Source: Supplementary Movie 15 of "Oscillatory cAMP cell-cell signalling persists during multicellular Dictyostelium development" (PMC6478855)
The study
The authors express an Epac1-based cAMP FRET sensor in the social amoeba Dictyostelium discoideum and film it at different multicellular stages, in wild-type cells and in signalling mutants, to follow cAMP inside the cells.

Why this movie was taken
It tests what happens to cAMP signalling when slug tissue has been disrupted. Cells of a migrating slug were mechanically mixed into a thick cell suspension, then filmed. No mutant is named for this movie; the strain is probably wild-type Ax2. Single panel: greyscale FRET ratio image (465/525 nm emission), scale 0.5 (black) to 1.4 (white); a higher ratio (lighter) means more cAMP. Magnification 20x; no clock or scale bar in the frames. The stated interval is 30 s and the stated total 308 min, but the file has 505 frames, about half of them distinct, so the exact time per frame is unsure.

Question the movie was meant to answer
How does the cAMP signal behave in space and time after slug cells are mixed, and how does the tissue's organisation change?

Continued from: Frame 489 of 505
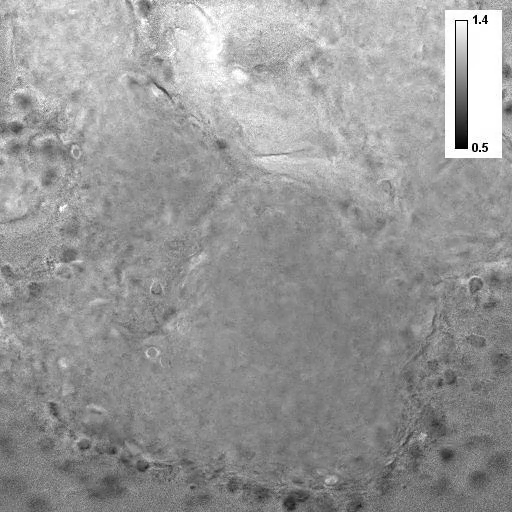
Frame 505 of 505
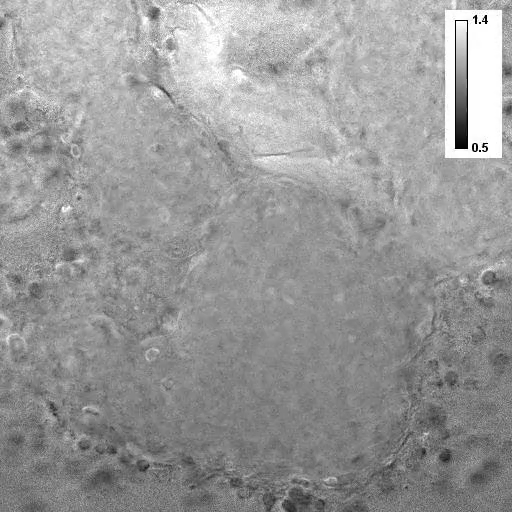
The large rounded mass relays a clear travelling cAMP wave, from the flank to the opposite margin. The raised zone crosses the core by about frames 494–497. The flank has already fallen by 497; the decline then sweeps across the core, leaving the far margin high last, around 500–502, before the mass settles to an even, lower ratio by 505. ACA relay followed by adaptation and RegA breakdown probably drives this. It is the fourth full pulse seen in this mass, about 100 frames after the third, or 50 min at 30 s per frame. The earlier waves entered along the outer margin, so the site that triggers this mass is not fixed.

The mass against the crease also fires: its low patch shrinks toward the crease-seam junction, is raised by 497, and fades by 502–505. Both sides of the seam are again high almost together, as near frame 394, so their phase difference is not fixed, though separate entry routes could explain this.

The movie ends with mixed slug cells repeatedly relaying cAMP within cohesive, rounded masses, but the seam remains and no tip has formed.

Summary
Slug cells mixed into a disordered layer rebuild cohesive tissue and resume cAMP relay. Cells probably signal through cAMP receptors and ACA, then adapt while phosphodiesterases clear the cAMP; the Epac1 sensor reports only the resulting cytosolic level. At the stated 30 s per frame, 505 frames cover 252 min, not 308. The recording jumps between frames 121 and 122 and between 234 and 235; the missing time probably lies there, so intervals across these breaks are unknown.

During frames 1–121 (60 min), clumps merge and margins retract, with only small local pulses beyond the crease (peaks near 64 and 78). The first large wave starts at one outer edge at frames 125–129, crosses the central mass and is followed by firing in the neighbours until about 167. Afterwards the masses keep different rhythms. The central mass fires fully only four times, peaking near 143, 285, 395 and 497; the last two gaps are about 50–55 min. The mass beside it fires from the rounded end more often, peaking near 264, 274, 324, 376, 390, 415, 430, 460 and 495, with a small local pulse at the rounded end near 227. The tissue ends as rounded, cohesive masses without a tip.

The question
The movie answers this partly. It shows clearly that mixed slug cells relay cAMP as repeated travelling rises and falls: frames 125–155 show the first, 259–291 the second, and 487–502 the cleanest. This agrees with the finding that cells dissociated from slugs still raise cAMP when given cAMP (PMC6345914). Firing is local and often out of phase, not one synchronous oscillation. Meanwhile, the disordered layer becomes compact, rounded masses (compare frames 1, 151 and 505), but forms no tip.

The movie alone cannot show what mixing changed. In the same paper's movie of an intact migrating slug (Supplementary Movie 13), the front brightens and dims about every 25 frames, or 12 min, while the rear stays low. Mixed tissue instead pulses from several sites. Nor does this movie show cell-type sorting, since prestalk and prespore cells are not distinguished.

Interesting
1. Large waves appear only after compaction, although small groups pulse earlier. Restored contacts, accumulated extracellular cAMP or re-expressed early signalling genes could explain the delay. I am confident of the order, not of its cause or exact length, because a recording break comes just before the first wave. Varying cell density, blocking adhesion and following *acaA* and *carA* reporters without interruption would separate these.

2. The rounded end beside the cleft repeatedly fires first in its mass, sometimes in close pairs 10–14 frames apart (264 and 274; 376 and 390), about 5–7 min. Aggregating cells and tight mounds oscillate about every 5 min (PMC6345914), so the pairs may show the basic relay cycle, with longer silences when no trigger arrives. The later gaps are uneven, so steady quickening is not supported. The site may hold a pacemaker, perhaps rich in prestalk cells, or receive waves from outside the field. Confidence is high for the recurring site and low for its identity. Wider imaging with a prestalk marker would test this.

3. Two masses that touch along a seam keep different rhythms (frames 310–489), although both are high together near 394 and 497. The central mass is first triggered from its outer margin and last from its flank, not visibly across the seam. The seam could be a sheath- or gap-like barrier to cAMP, or the masses may simply have different triggers and refractory periods. Confidence is moderate for independent rhythms and low for their cause. Local cAMP uncaging on one side, with labelling of the sheath and cell boundaries, would distinguish these.

